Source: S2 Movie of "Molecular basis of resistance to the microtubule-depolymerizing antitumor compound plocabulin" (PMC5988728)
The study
The authors use the filamentous fungus Aspergillus nidulans, whose hyphal cells contain several nuclei, to study plocabulin (PM060184), a drug that binds β-tubulin and depolymerizes microtubules. They mutagenized spores with UV light, selected colonies able to grow on the drug, and sorted these mutants into classes by growth.

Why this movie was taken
It is part of the tests of how microtubules and nuclei of the selected mutants respond to the drug. It shows a living hypha of the class F mutant, grown without drug and then shifted to medium with plocabulin (1 µM in the text for these experiments); the label reads 21 min, apparently time in drug. GFP-TubA (α-tubulin, green) labels microtubules and HhoA-mCherry (histone H1, red) labels chromatin; overlap looks yellow. Widefield fluorescence, one merged panel, 5 frames. The printed clock runs from 00:00.000 to 01:03.523, apparently minutes and seconds. No scale bar is visible. A white arrow marks one position near the upper right; the paper's text does not explain it.

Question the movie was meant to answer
How do the microtubules and chromatin of this mutant behave over about one minute in the presence of the drug?

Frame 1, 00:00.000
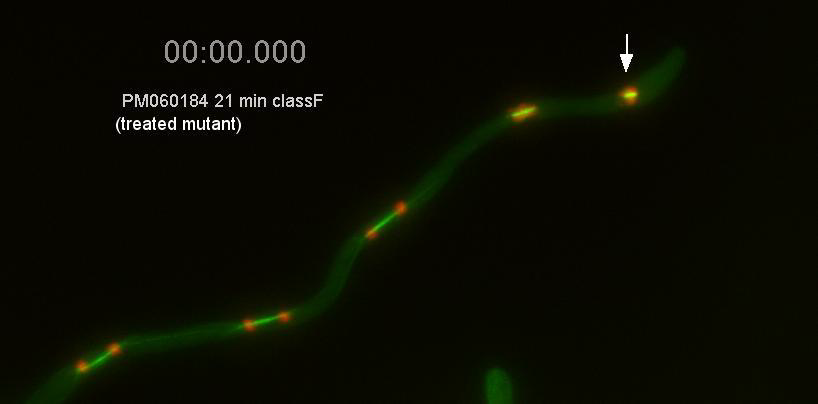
This hypha of *A. nidulans* is a tube in which several nuclei share one cytoplasm and often enter mitosis almost together, in a wave. In interphase, long cytoplasmic microtubules run along the hypha, carrying cargo and helping to position nuclei. At mitosis most of these disassemble, tubulin enters the nuclei, and each nucleus builds a spindle between its two spindle pole bodies, within a largely retained nuclear envelope. Plocabulin binds β-tubulin and should collapse these polymers; the experiment asks whether class F microtubules still assemble and work in its presence.

After about 21 min in drug, this mutant has spindles in all five visible mitotic figures. Three, farther from the tip, are in anaphase: a straight GFP-TubA bar joins two separated, compact HhoA-mCherry masses, so these spindles have already segregated chromatin. The two nearest the tip are earlier, with short spindles overlapping a single chromatin mass, probably metaphase or, in the longer one, anaphase onset. The arrow marks the one closest to the tip. Faint filaments beyond some poles may be astral microtubules. The diffuse cytoplasmic GFP-TubA is mostly unpolymerized tubulin, which mitosis alone could explain. Whether the lagging nuclei are delayed by drug or simply later in the wave is not yet clear.

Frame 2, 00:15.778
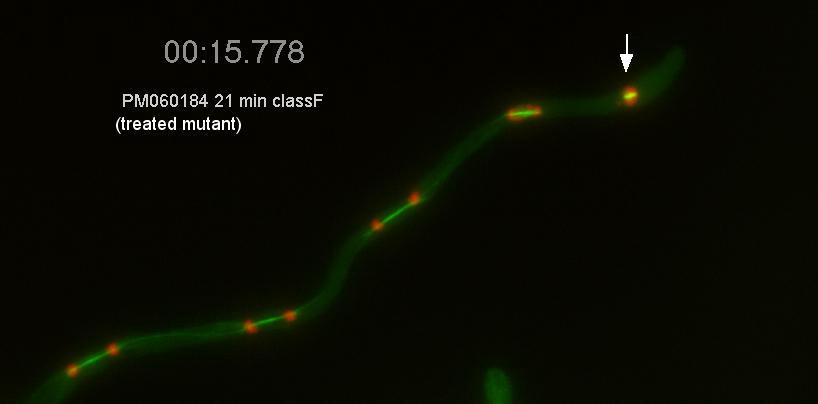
The mutant's spindles are not just present in drug, they are working. In 16 s all three anaphase spindles lengthen by roughly 15-25%, carrying their compact HhoA-mCherry masses farther apart, which is anaphase B. The GFP-TubA bars become dimmer as they stretch, as expected if antiparallel microtubules slide apart and the bundle thins, though bleaching could add to the dimming. In other fungi, kinesin-5 motors in the midzone and dynein pulling on astral microtubules share this work [PMC5192431]. The spindle third from the tip also shifts bodily tipward, its leading pole moving farther. Faint filaments extend beyond both of its poles, so a stronger pull on the leading side, or a push from behind, could move it; cytoplasmic flow could also carry it.

The second nucleus from the tip now has chromatin at both ends of a slightly longer spindle, so it has entered anaphase. The arrowed nucleus keeps a short spindle on one mass. This tipward sequence favours a mitotic wave over drug arrest, but the arrowed nucleus has yet to show it.

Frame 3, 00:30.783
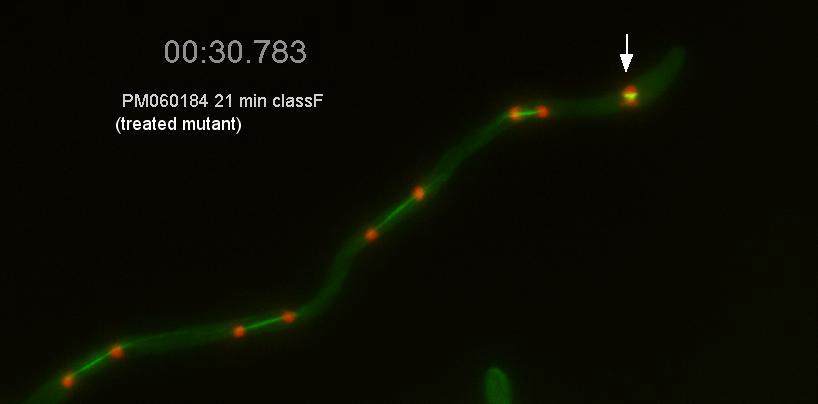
The mutant's spindles keep elongating in drug, and faster than before: the three older ones gain roughly 25-40% in 15 s. In *Ustilago*, a slow kinesin-5 phase gives way to fast elongation pulled by cortical dynein [PMC5192431]; a similar switch may explain the acceleration here, but no motor is labelled. The GFP-TubA bars stay straight and unbroken, as expected if existing microtubules slide without much new polymer in the bundle. In all three, the rear pole travels farther than the leading one. The tipward shift of the third spindle has therefore not continued, so its movement probably reflects a changing balance of astral pulling or cytoplasmic flow.

The second nucleus from the tip has resolved its chromatin into two compact HhoA-mCherry masses at the ends of a spindle that has lengthened little. Chromatin moving to the poles as kinetochore microtubules shorten (anaphase A) would explain this, and it confirms anaphase onset.

The arrowed nucleus has not changed stage. Its short GFP-TubA bar still lies along the hypha, and its chromatin still straddles the bar crosswise as one mass, as it did in the earlier frames. That arrangement fits metaphase, with no segregation yet.

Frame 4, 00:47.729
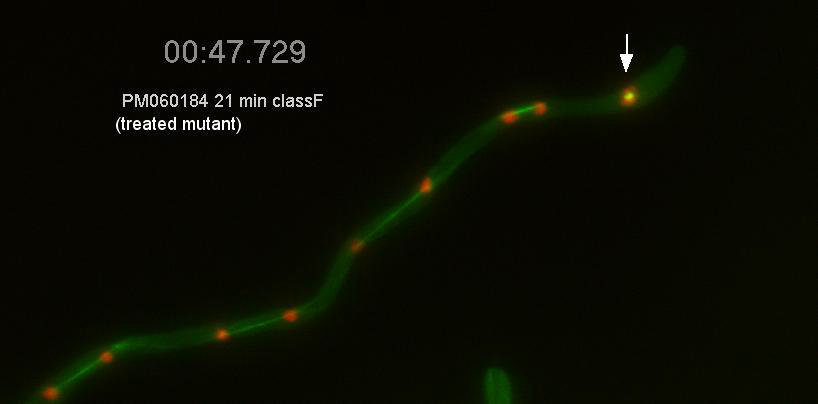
The mutant's anaphase B spindles keep elongating in drug, but no longer in step. The third spindle from the tip gains about 45% in 17 s and the fourth about 40%, while the rearmost gains only about 15% and shifts bodily away from the tip, its leading pole moving backward too. That spindle is shorter than the third, so length alone does not explain its slowing. Filaments beyond its leading pole brighten, probably astral microtubules, yet this pole retreats from them. Any pull they exert is therefore outweighed, or they push; unequal astral forces or cytoplasmic drag are plausible. The longest GFP-TubA bars are now very dim but continuous, so enough microtubule overlap probably persists to link their halves.

The second nucleus from the tip has moved its two chromatin masses modestly farther apart on a lengthening spindle, suggesting that anaphase B is starting.

The arrowed nucleus still holds one HhoA-mCherry mass, but its GFP-TubA bar has shortened along the hypha toward a focus and lost a little signal. The spindle may be losing polymer or tilting out of the plane; a small focus change could add to this. Delay in metaphase, by drug or checkpoint, remains possible.

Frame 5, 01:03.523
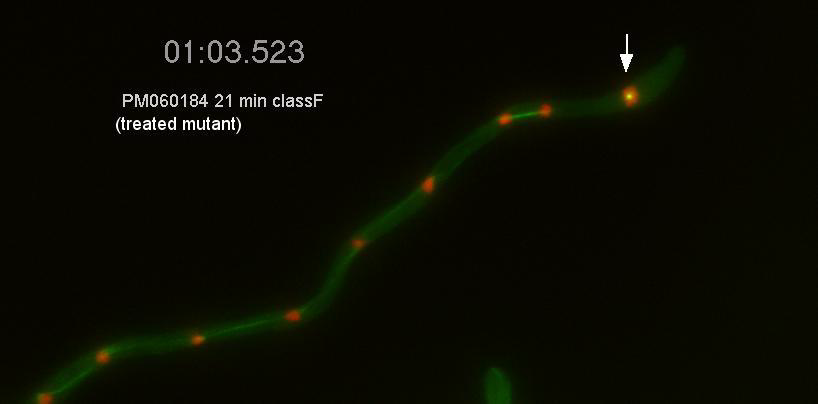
The mutant's third spindle from the tip has stopped elongating and largely disassembled. Its straight GFP-TubA bar has faded into the diffuse cytoplasmic signal, while its two HhoA-mCherry masses hold their separation. A new filament runs into the cytoplasm behind its rear pole, perhaps astral or early interphase microtubule regrowth. Polymer forming outside the spindle as the spindle is lost fits mitotic exit better than collapse by drug, though a drug contribution cannot be excluded.

The fourth spindle reaches a similar length but keeps a thin bar, gaining about 40% in 16 s, so length alone does not set disassembly. Almost all its growth comes from the rear pole moving backward, consistent with sliding against a held leading pole or with rear astral pulling. The rearmost spindle gains less than 10% and its bar dims and bows, so it may be nearing exit.

The second nucleus lengthens by about a quarter, confirming anaphase B. In the arrowed nucleus the GFP-TubA bar has shrunk to a round focus on one undivided, still sharp chromatin mass, and its total signal has fallen by about a fifth since 31 s, more than the cytoplasm's. An end-on spindle should mostly keep its signal, so polymer loss is now more likely. Wild-type nuclei after 25 min in drug, in the companion movie, hold similar foci on unsegregated chromatin, so a drug effect is plausible but unproven. Four of five nuclei have segregated chromatin in drug.

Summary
Five nuclei share the cytoplasm of this class F hypha and divide slightly out of step. Each has its own microtubule spindle. At 0 s, about 21 min into drug, the three nuclei farther from the tip are already in anaphase, with GFP-TubA bars joining separated HhoA-mCherry masses. By 48 s these spindles are roughly 1.8 to 2.4 times longer and much dimmer, as expected if antiparallel microtubules slide apart in anaphase B.

The second nucleus from the tip begins segregating at about 16 s, has two distinct masses by 31 s, and elongates through 64 s. The third spindle reaches full length by 48 s. By 64 s its bar has mostly disassembled while its chromatin stays apart and a filament appears behind its rear pole, probably at mitotic exit. The fourth keeps elongating, to about 2.7 times its starting length, and the rearmost slows. The arrowed nucleus does not segregate: its short GFP-TubA bar is steady to 31 s, then shrinks to a small focus on one chromatin mass.

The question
The movie answers the question partly. Class F spindles exist and work in drug: three anaphase spindles elongate (0–48 s), a fourth nucleus enters anaphase (by 16 s), and separated chromatin stays apart when one spindle disassembles (64 s). Plocabulin has therefore not abolished spindle function in this hypha. In the companion wild-type movie, untreated nuclei elongate their spindles and segregate, whereas mitotic nuclei after 25 min in drug keep only GFP-TubA foci on unsegregated chromatin for about two minutes. That contrast supports resistance in class F.

The two movies do not show how strong the resistance is. This one has no untreated class F hypha, covers one minute in one hypha, and begins with spindles already built, so spindle assembly in drug is not seen. The arrowed nucleus, which ends looking like treated wild type, may be drug-affected. Cytoplasmic microtubules are only faint; the filament behind the third spindle hints at regrowth after mitosis but is seen in one frame.

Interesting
1. The arrowed spindle shrinks from a bar to a spot and loses about a fifth of its signal after 31 s, while its chromatin stays sharp and undivided. Partial collapse in drug fits this better than a turn end-on, which should mostly keep the signal. Confidence is low to moderate: this is one nucleus in one focal plane. Z-stacks with spindle-pole and kinetochore markers, with and without drug, would distinguish them.

2. The third spindle disassembles while the fourth, slightly longer at 64 s, keeps its bar, although the two began at similar length. Exit may be timed nucleus by nucleus rather than by length or a shared cytoplasmic signal. The difference is clear, its cause uncertain. Imaging cyclin B or a midzone protein with tubulin in many hyphae would test this.

3. The fourth spindle's poles move unequally: from 16 s on, the rear pole travels far backward while the leading pole barely moves. Laser studies in other filamentous fungi point to astral pulling, with the central spindle limiting the rate [PMC5192431]. Rear astral pulling or anchoring of the leading pole could cause the asymmetry here. The asymmetry is clear, the mechanism a guess. Laser-cutting the midzone or astral microtubules, or conditionally inactivating dynein, would separate pulling from sliding.

